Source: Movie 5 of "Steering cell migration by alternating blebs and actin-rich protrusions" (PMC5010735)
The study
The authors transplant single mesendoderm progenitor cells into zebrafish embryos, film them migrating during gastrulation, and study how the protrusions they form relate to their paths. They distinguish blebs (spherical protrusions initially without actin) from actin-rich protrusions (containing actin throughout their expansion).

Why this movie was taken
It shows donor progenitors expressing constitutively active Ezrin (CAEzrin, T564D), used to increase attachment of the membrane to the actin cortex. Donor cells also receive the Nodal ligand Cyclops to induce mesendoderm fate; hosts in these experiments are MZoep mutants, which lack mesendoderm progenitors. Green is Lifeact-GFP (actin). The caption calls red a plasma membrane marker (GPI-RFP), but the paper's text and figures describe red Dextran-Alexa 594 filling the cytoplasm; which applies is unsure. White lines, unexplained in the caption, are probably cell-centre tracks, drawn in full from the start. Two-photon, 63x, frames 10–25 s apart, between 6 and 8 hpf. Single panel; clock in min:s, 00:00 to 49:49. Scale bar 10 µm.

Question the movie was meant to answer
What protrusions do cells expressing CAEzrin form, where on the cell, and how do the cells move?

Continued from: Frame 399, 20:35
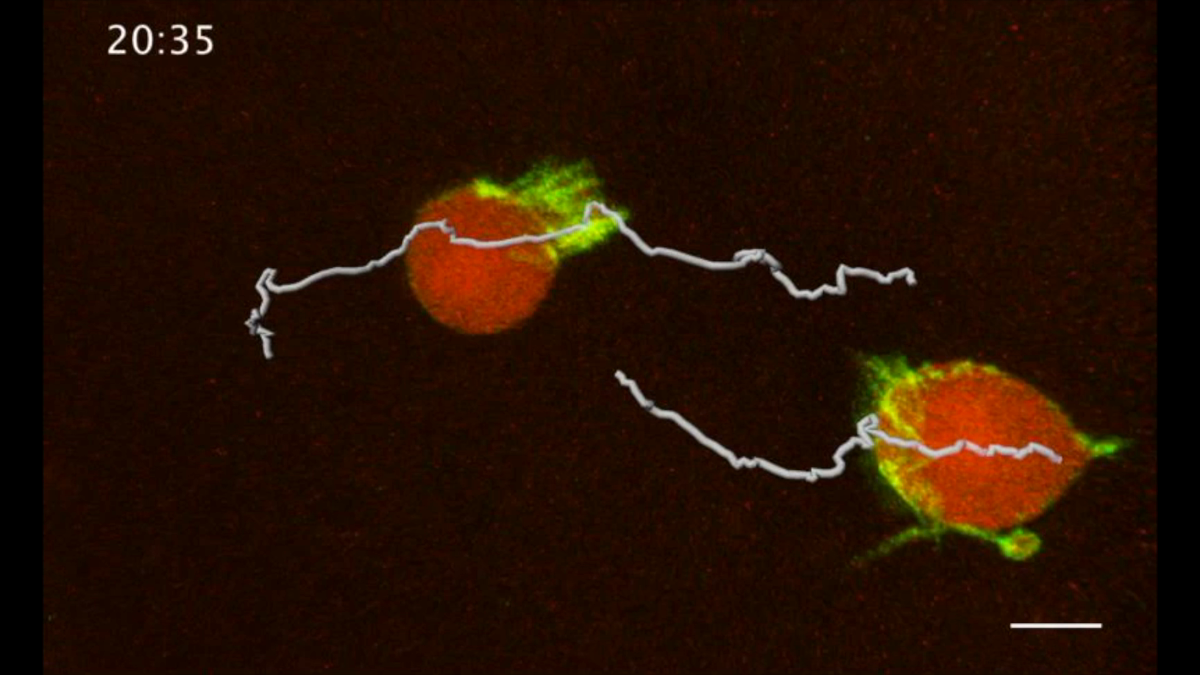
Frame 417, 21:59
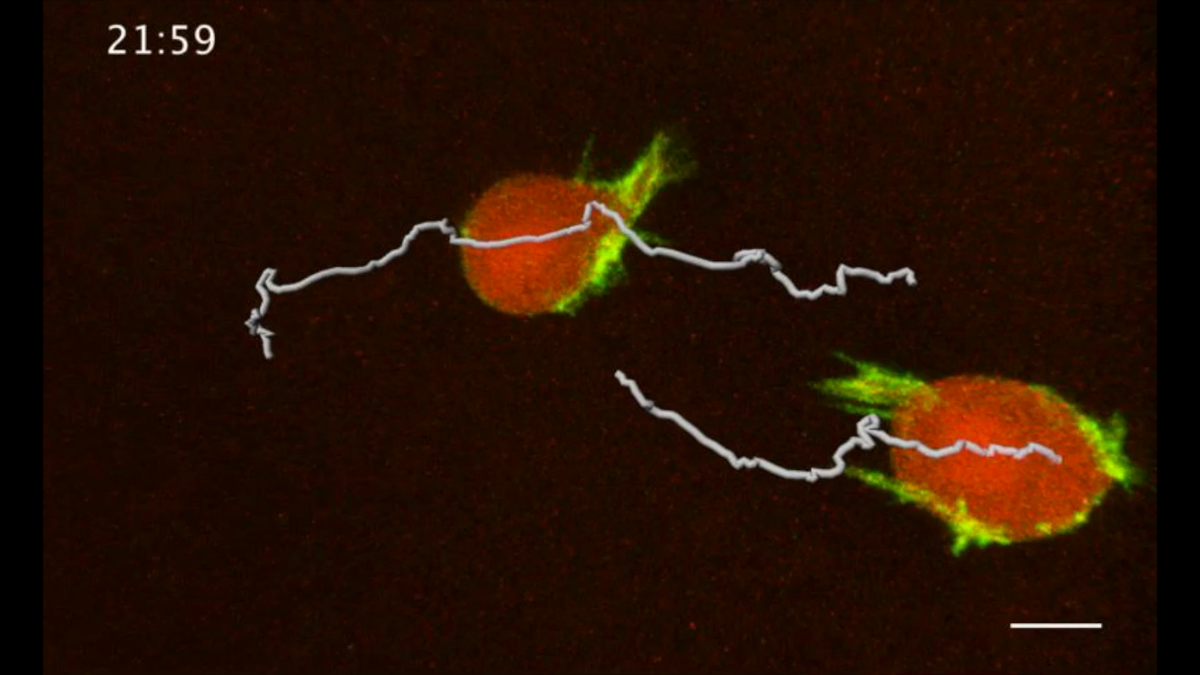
The first cell now moves at its fastest, about 6 µm (roughly 4 µm/min), with protrusive actin confined to its forward half and no rear process opposing it. Its broad Lifeact lobe reaches forward by 20:52, then narrows and swings off-axis into a forked process. A thin cortical actin rim beside the lobe's base at 21:25 becomes a spiky crescent by 21:59, facing the next stretch of track. The cell thus probably builds a new front before the old one is spent.

The neighbour cell barely advances until 21:09, then moves about 3 µm as its stub-like front spreads into a spiky Lifeact cap, perhaps renewing traction. Its rear actin splits into two spiky clusters and clears from the cortex between them. The upper cluster's tips extend 4–5 µm backward while the body moves forward, so this is active growth of a rival front. The curved bands disappear without an empty bulge, further favouring folds over a refilled bleb. The flank bulb flattens into the cortex by 21:09, and spikes later form nearby.

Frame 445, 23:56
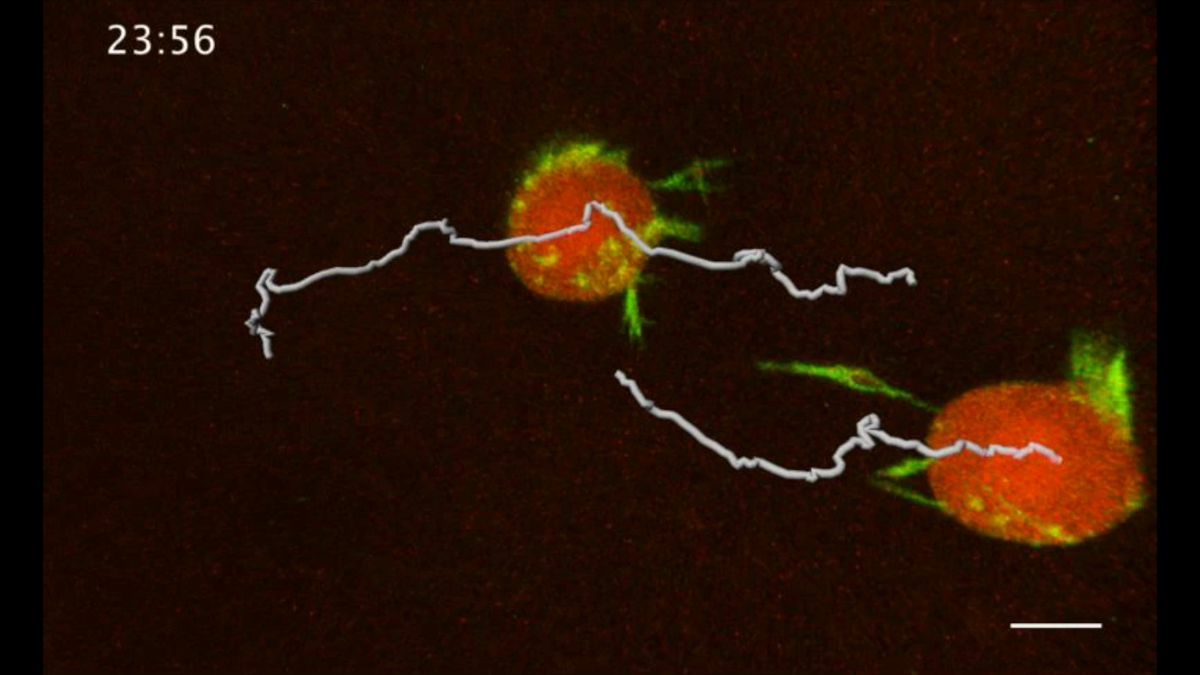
The neighbour cell swings its front off-axis while its rear rivals lose their link to the body. Its Lifeact cap splays into spikes by 22:32, then grows into a broad, striated fan about 8 µm long on one corner of the front, as actin thins elsewhere along that edge. The body advances about 4 µm (2 µm/min). The upper rear process loses actin at its base but its tip extends about 6 µm backward, mostly between 22:49 and 23:22. It is thus both stretched and growing, not just left behind. The lower rear cluster withers into a V of thin processes, too poor in cell-body signal to suggest a bleb.

The first cell loses its single front and slows, from nearly 4 µm/min before 22:32 to about 2 µm/min after it, gaining about 5 µm as it rounds up. The crescent I read as its next front becomes a lobe, then a thin sideways process; the forked process also shrinks. From 22:49 actin patches gather on the opposite flank, forming a spiky cap by 23:56. The slowing fits fading traction from the old processes, though tissue movement may carry part of the advance. No actin-free bulge appears.

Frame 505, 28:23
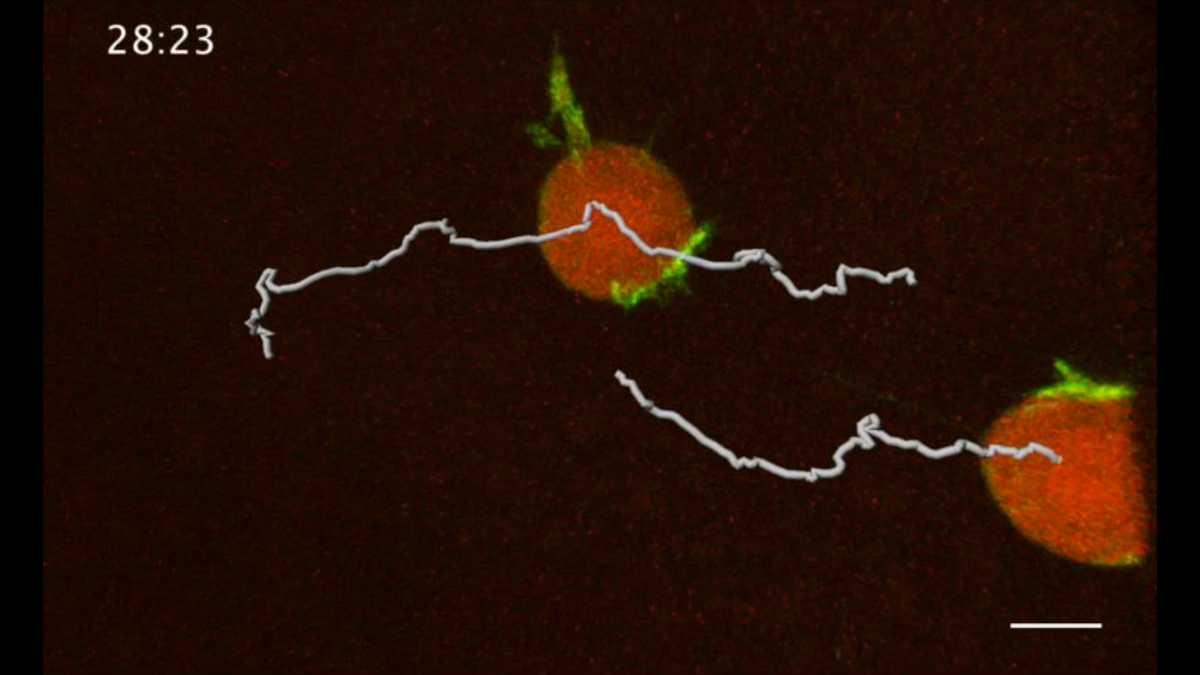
The first cell nearly stalls after losing its forward protrusions, moving only 3–4 µm (under 1 µm/min). This makes steady tissue drift a weaker explanation for its earlier advance. Its flank cap spreads into a spiky fan by 25:19, condenses into a backward-leaning process by 26:09, then swings sideways as a slender, actin-poor-based strand: assembly without useful traction. A small Lifeact patch on the track-facing side, visible from 26:43, widens into a spiky crescent by 28:23, probably the next front.

The neighbour cell disengages its rear as it resumes its advance. Its fan narrows to a column while actin clusters on the opposite flank, giving two broad, spiky lateral domains by 26:09. The rear edge barely moves until then, as the lower rear processes wither and the upper one's bulb reels in. It advances about 3 µm by 26:59, as the bulb is absorbed, and another 2–3 µm by 28:23 while a thin thread lingers behind and fades. Released drag and summed lateral pulls could both contribute, but its front has left the field.

No actin-free bulge is visible apart from that retracting, Lifeact-poor bulb on its thread.

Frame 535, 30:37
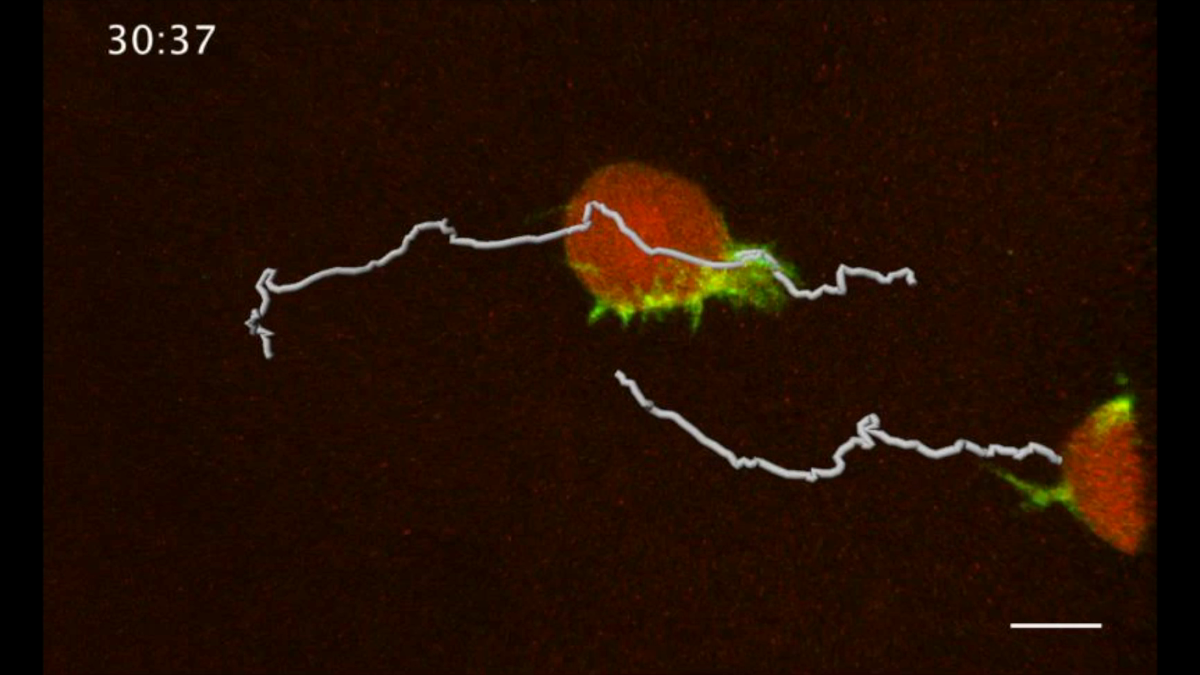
The first cell restarts by replacing its sideways strand with a front facing its track. The Lifeact crescent that I suggested as its next front spreads along the cortex by 29:13, then extends on its leading corner into a broad lobe reaching about 8 µm ahead by 30:37. Meanwhile the strand shrinks to remnants. The body advances about 4 µm (just under 2 µm/min), mostly in one run between 29:13 and 30:03, as the lobe extends and the strand withers, consistent with growing traction and lost opposition.

The neighbour cell's rear advances about 9 µm (4 µm/min), despite a large protrusion there. Its lateral actin domain splits by 29:13 into a spiky lobe and a backward-reaching sheet. The sheet becomes a slender process that swings across the rear between 29:30 and 30:03, then points backward and forks by 30:37. Such swinging suggests a weakly anchored process, probably unable to resist traction from the unseen front, though rear contraction could contribute.

Both new protrusions contain Lifeact as they extend; no actin-free bulge is visible.

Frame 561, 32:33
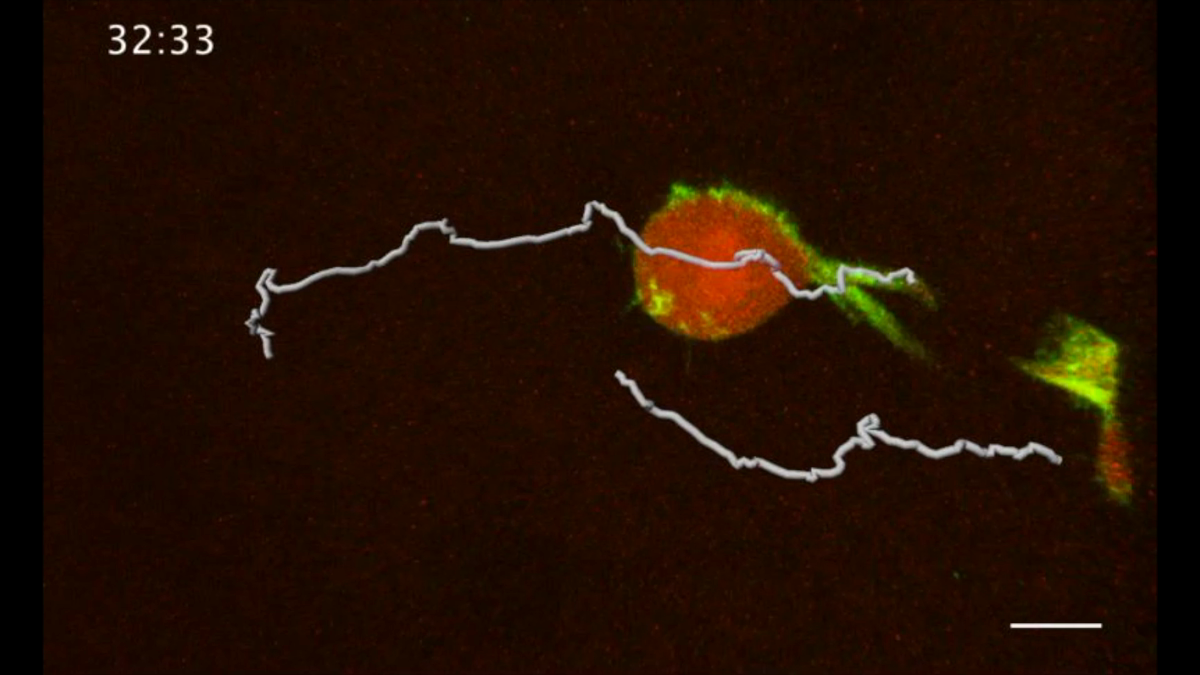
The first cell now migrates with its front well aligned to its track, advancing about 8 µm (roughly 4 µm/min, equal to its fastest earlier run). The Lifeact crescent along its flank clears by 31:27, leaving actin concentrated in the forward lobe, which lengthens into a spiky fan. The body tapers into that fan and follows, as expected if the fan has gained traction. From 32:00 the fan splits into two diverging processes, probably sampling directions, without slowing the cell. Meanwhile a thin cortical actin rim on the opposite flank thickens and grows spikes, perhaps seeding another front. A small actin patch also appears toward the rear.

The neighbour cell's body continues out of view while its slender rear process thins and vanishes by 32:17, so it offered little lasting resistance. Its lateral lobe lengthens into a column by 31:27, then spreads into a broad backward-facing fan, an active protrusion rather than a passive tail.

These protrusions contain Lifeact as they extend; no actin-free bulge is visible.

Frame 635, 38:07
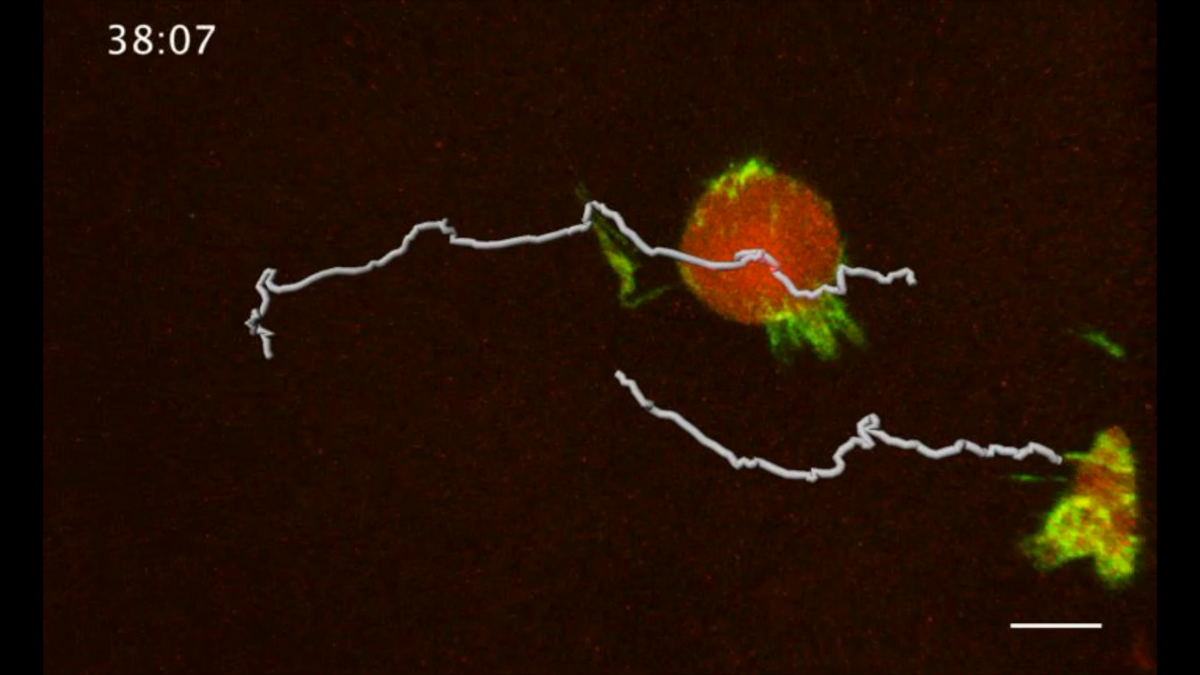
The first cell loses its front's link to the body, then is drawn briefly backward as a rear protrusion takes over. By 33:24 its forked process has a thin base, and the body has lost its taper, as if tension were released. The distal part splays, shrinks to a stub by 36:11 and is gone by 37:17. The body still gains about 6 µm by 35:37, slowing as it goes.

The flank rim I suggested as a next front brightens but yields no large protrusion. Instead, the small rear patch grows a spiky lobe by 35:20, which lengthens while actin spreads along the adjoining cortex. Between 35:54 and 37:17 the body flattens and points toward that lobe and slips back more than 2 µm, so the rear protrusion probably pulls once the front lets go, although loss of forward tension could contribute. The lobe then trails on a thin thread, a new spiky fan forms on the forward-facing underside, and by 38:07 the body has regained about 1.5 µm.

The neighbour's backward-facing fan lengthens into a column, then shrinks to a remnant. A second broad Lifeact-rich domain replaces it, but its body remains largely out of view.

Curved actin bands in the first cell's flank at 33:24 could mark a refilled bleb or folds; the outer rim carries Lifeact in each successive image, so no empty stage is seen.

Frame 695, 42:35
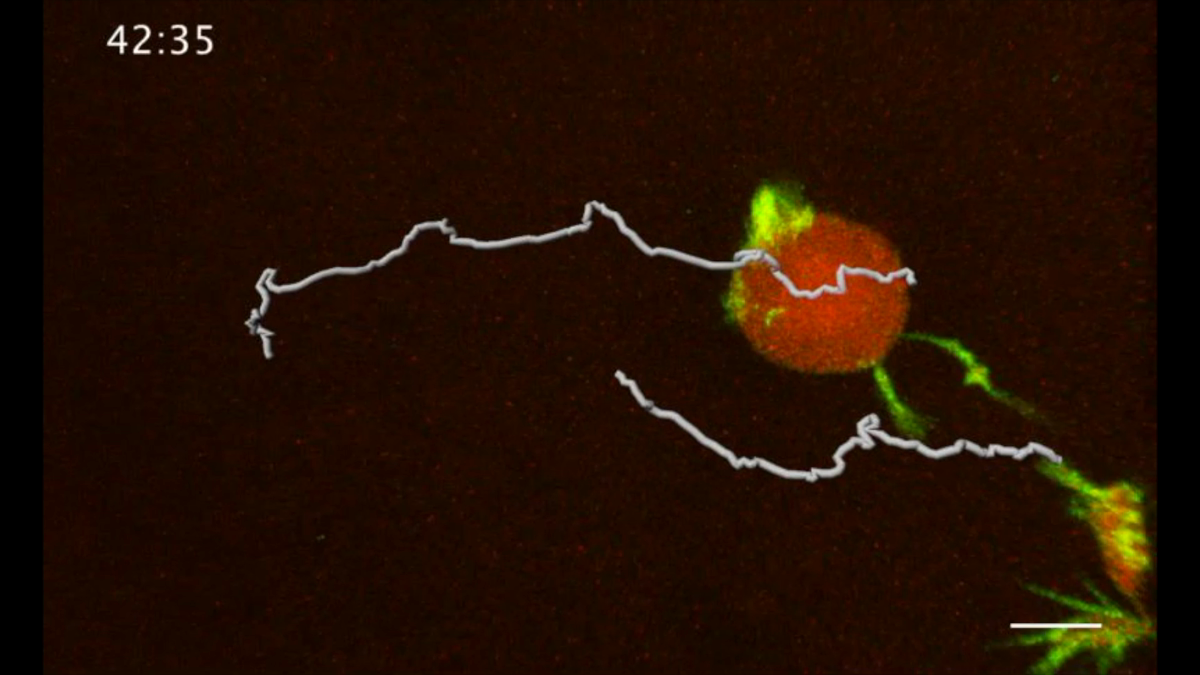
The first cell resumes migration once the underside fan becomes its front, as I suggested, and its tail lets go. It gains about 8 µm overall, slowly until 40:54 and then at roughly 2.5 µm/min. The fan gathers into a pointed Lifeact-rich lobe by 38:41, then separates into a slender process ahead and a shorter, broader one beside it. The rear remnant stays tethered as the body tapers toward it at 40:21, then reels in by 41:44 and is gone by 42:35. That timing fits released drag plus forward traction.

By 42:35 both front processes have thin bases and the body has rounded up, so this front may be losing its grip, as earlier ones did. The old cortical cap fades by 41:11, but new actin gathers on the rear cortex by 41:44, bristles with spikes and grows into a stout Lifeact-rich lobe, probably a new rival. Actin is present from the first rim to the finished lobe, so this is not a bleb.

The neighbour's visible part shrinks to a tapered, actin-striped piece with a backward process. The radiating spiky fan below may be its own or another donor's; a separate patch of cell-body signal at the field edge nearby makes another donor plausible.

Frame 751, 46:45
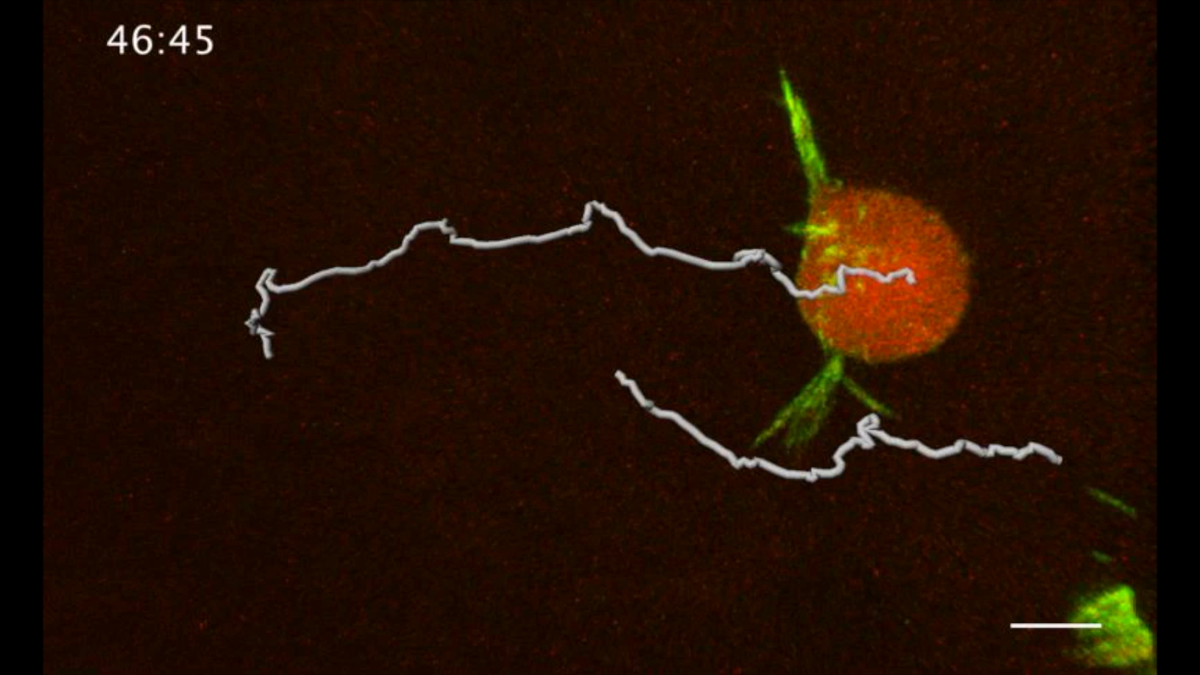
The first cell loses its front, as its thin-based processes suggested it would, and rebuilds its protrusions beside and behind the body. The longer front process hooks back and shortens by 43:58, and both front processes are gone by 44:31. The rear lobe I called a rival enlarges, then narrows into a process about 12 µm long whose tip is still extending at 46:45, so it is growing rather than simply trailing. The rear cortical cap yields a second lobe that shifts to the underside and becomes a thin-based fan.

Actin also spreads from the rear lobe's base along the cortex to the leading side by 45:22, raising small spikes, but clears by 46:45 without making a front. The body moves in three steps: about 4 µm forward by 44:31 while its front processes shorten, about 3 µm sideways by 45:38, toward the flank with the large lobe and the cortical band, and then nearly 3 µm forward. The sideways step suggests that these off-axis domains can pull. The last step lacks a large leading protrusion; out-of-plane traction or tissue movement could explain it.

No actin-free bulge is seen. The neighbour breaks into actin-rich fragments, then a broad lobe appears whose owner is uncertain.

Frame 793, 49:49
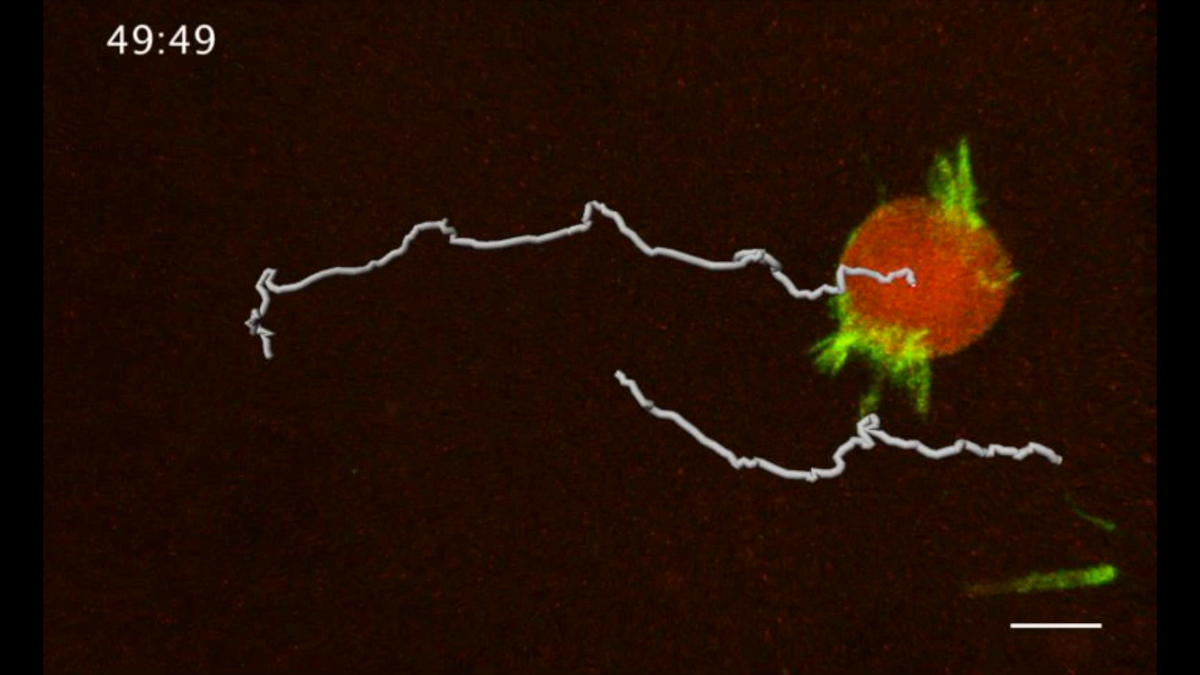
The first cell exchanges its whole set of protrusions while still creeping forward, about 4–5 µm (1.5 µm/min). The long rear process I saw growing thins at its base by 47:35 and is nearly gone by 49:49. The underside fan splits into threads, leaving a detached-looking remnant. Meanwhile small Lifeact spikes line the leading cortex by 47:35 and become a broad lobe by 48:25. That lobe then shifts to the flank and narrows into an off-axis tuft, while a second spiky domain spreads over the rear underside. These opposed domains probably limit useful traction.

Actin spots lie behind the leading edge at 48:42, but spikes were there before the lobe grew, favouring an actin-rich protrusion over a refilled bleb. The fragment whose owner is uncertain narrows to a column.

Overall, this cell travels about 70 µm net in 50 minutes using actin-rich protrusions that repeatedly form off-axis. No clear bleb appears, consistent with CAEzrin suppressing blebbing, though brief ones could be missed and no control cell is shown.

